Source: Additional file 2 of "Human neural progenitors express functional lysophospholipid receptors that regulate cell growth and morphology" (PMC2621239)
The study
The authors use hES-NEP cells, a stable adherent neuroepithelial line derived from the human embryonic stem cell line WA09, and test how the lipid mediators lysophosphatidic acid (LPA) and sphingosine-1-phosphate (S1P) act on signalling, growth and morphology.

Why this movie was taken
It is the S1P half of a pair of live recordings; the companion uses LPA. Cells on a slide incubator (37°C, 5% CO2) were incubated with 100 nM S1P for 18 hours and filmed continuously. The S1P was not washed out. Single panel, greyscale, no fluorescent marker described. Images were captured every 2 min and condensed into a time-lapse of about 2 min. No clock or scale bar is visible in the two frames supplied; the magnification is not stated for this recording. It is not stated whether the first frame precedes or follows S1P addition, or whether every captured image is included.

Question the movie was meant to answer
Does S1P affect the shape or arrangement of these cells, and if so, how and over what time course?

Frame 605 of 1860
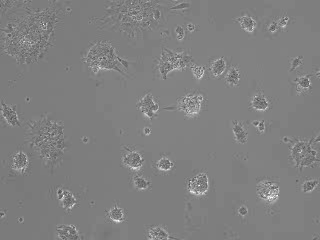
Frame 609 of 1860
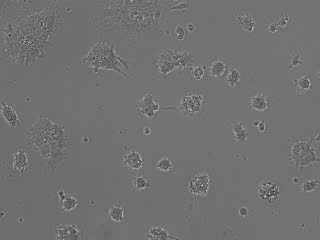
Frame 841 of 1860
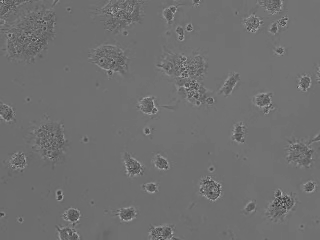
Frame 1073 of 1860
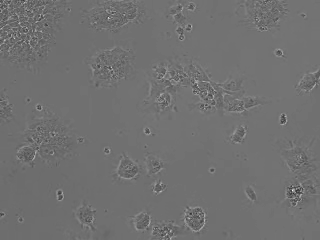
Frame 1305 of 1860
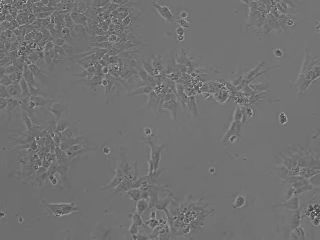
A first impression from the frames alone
One isolated cell appears to spread and round repeatedly, with wider excursions each time, before it stays spread. Seen: the cell is round up to about frame 690, oval at 743-849, rounder at 902, spread or spindle-shaped at 955-1073, round at 1114, spindle-shaped at 1167-1220, very long at 1273, round at 1305-1326, then multipolar and linked to the right-hand group at 1379. No daughter pair appears in the sampled frames. The notes recorded only the 1305 rounding. The rounded states are about 190-210 frames apart, roughly 2 h if timing is even, and the spread phases lengthen. Inference: with no neighbours, RhoA contraction and Rac protrusion may behave as a relaxation oscillator as S1P signalling wanes, so recovery would be a series of failed attempts and not a smooth return. Sampling is coarse and only one cell was followed, so irregular switching is equally possible.

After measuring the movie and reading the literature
Lone cell stretches, snaps round, then stretches again
During recovery from the lipid signal S1P, one isolated human neural progenitor twice stretched out slowly and then snapped back to a ball, and it became branched and stayed spread only after a process from neighbouring cells reached it.

What is missing comes first. There is no untreated recording, adhesion marker, Rho or Rac sensor, or ROCK inhibitor movie of a single cell, so any link to S1P and any mechanism is untested. The claim covers one cell.

After S1P, these human neural progenitors round and clump, then respread over hours. The first reader noticed a solitary cell that seemed to respread by repeated attempts. Dense tracking shows this is partly right. The cell is a ball of about 14 px until roughly frame 925, stretches to 23 px, and between 1101 and 1105, one kept frame, snaps to 15 px. It rests, stretches to 40 px, and collapses at 1281-1297. After a second rest it extends to about 22 px, and after a process from the right-hand group reaches it at about 1377 it branches and joins the group. No daughter, splice or swap was found, and an automated scan found the same track and both collapses.

So there are two clear collapses, not three: the rounding near 893 follows an oval only a few pixels longer than a ball. Partial retractions intervene at 1065-1069, 1161-1197 and 1221-1245. Extensions grow once, then the third is shorter. The period test is negative but recovers an injected rhythm only a quarter of the time.

In both full collapses the cell finishes 2-4 px from one end of its former spindle, as if one end let go. Against this, only one of three partial retractions clearly did so, an LPA-treated cell collapsed to its centre, and a second S1P cell could not be measured cleanly as it was leaving a neighbour. I therefore favour stepwise, stick-slip-like migration at only about 50%, with irregular Rho pulses as the main rival. Contact came before branching, in one event of one; falling S1P at the same time would look identical.

Extended-compact switching was also seen in two LPA-treated cells, without a growing series.

The paper reports ROCK-dependent rounding of the population, peaking near 5 h and reversed by 18 h; its stills, hours apart, cannot show these events. The nearest paper I opened, on discontinuous migration, describes protrusion, polarization and dramatic retraction cycles at low adhesion. Others cover stick-slip, rounding after partial detachment and Rho dynamics. What is left as new is the setting: a human neural progenitor recovering from S1P. It is a new instance of a known kind, of modest interest.

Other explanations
1. Excitable, irregular Rho contraction pulses without a clock, about 25%. For: abruptness, refractory-like rests, central collapse in the LPA cell. Against: no activity was measured; it may be the molecular side of the same event as the best explanation.

2. RhoA/Rac relaxation oscillator as S1P wanes (reader's reading), about 10%. For: sawtooth shape, two similar long intervals. Against: one of three events is marginal, partial retractions fall at other times, amplitude does not keep growing, no period in a weak test.

3. Aborted mitosis, about 5%. Against: no daughters; two full roundings under 2 h apart; blebs or stubs at collapse.

4. Sick or dying cell, about 5%. Against: it ends well spread, branched and integrated.

5. Tracking error, focus or splice, about 5%. Against: dense tracking; no duplicates or cuts in the interval; an independent detector found the same track with events at 1097 and 1285, plus 1361, which is a segmentation drop as the cell thins and not a rounding.

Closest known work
NEAREST: PMC4749554 (opened, passages). H1299 and other lines in 'Discontinuous' migration cycle through lateral protrusion, polarization and dramatic tail retraction, favoured at low adhesion. Same: stepwise cycles, abrupt large retraction, turns. Differs: no S1P; no rest as a ball in the passages read; favoured by ROCK inhibition, whereas contractility should be high here. LEFT AS NEW: only the setting, i.e. two full collapses to a ball in one human neural progenitor during recovery from S1P.

PMC11062138 (opened, passages): review of 1D lanes with oscillating cell length and stick-slip models. Differs: confined lanes, other cells.

PMC7380942 (opened, passages): Rac1/RhoA oscillations and waves drive protrusion-retraction cycles. Same idea as the reader's; differs in cells and has sensors.

PMC11378911 (opened, passages): excitable Rho pulses precede edge retraction in HUVEC.

PMC10165398 (opened, passages): partial loss of adhesion triggers myosin-dependent interphase rounding.

PMC7593581 (opened, passages): LPA stops human NPC colony spreading; no single-cell cycles in passages read.

PMC4357610 (abstract opening only): same cell type, differentiation. Hennig 2020 (PMC6941913) could not be opened; known only through PMC11062138.

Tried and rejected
First segmentation jumped to the neighbouring clump at frame 717; discarded. A first movie-wide scan returned nothing and was replaced. In that scan, 6 of 31 S1P tracks other than the target (tracks 2, 9, 16, 18, 26) or the target itself (28) carried flagged events; the five non-target ones were not checked by eye. They lie mostly at frames 93-529, during initial rounding, and track 26 is a tiny body of about 69 px. 10 of 33 LPA tracks were flagged; 6 were inspected, and 23 (debris-laden cluster) and 24 (refractile clump) were rejected. The periodicity test was negative but weak (25% recovery), so it is not evidence against a clock. The test of end-directed collapse in other cells did not generalise: central in the LPA cell, confounded in the second S1P cell. Eight searches found no report of repeated spread-round cycles in S1P- or LPA-treated neural progenitors.

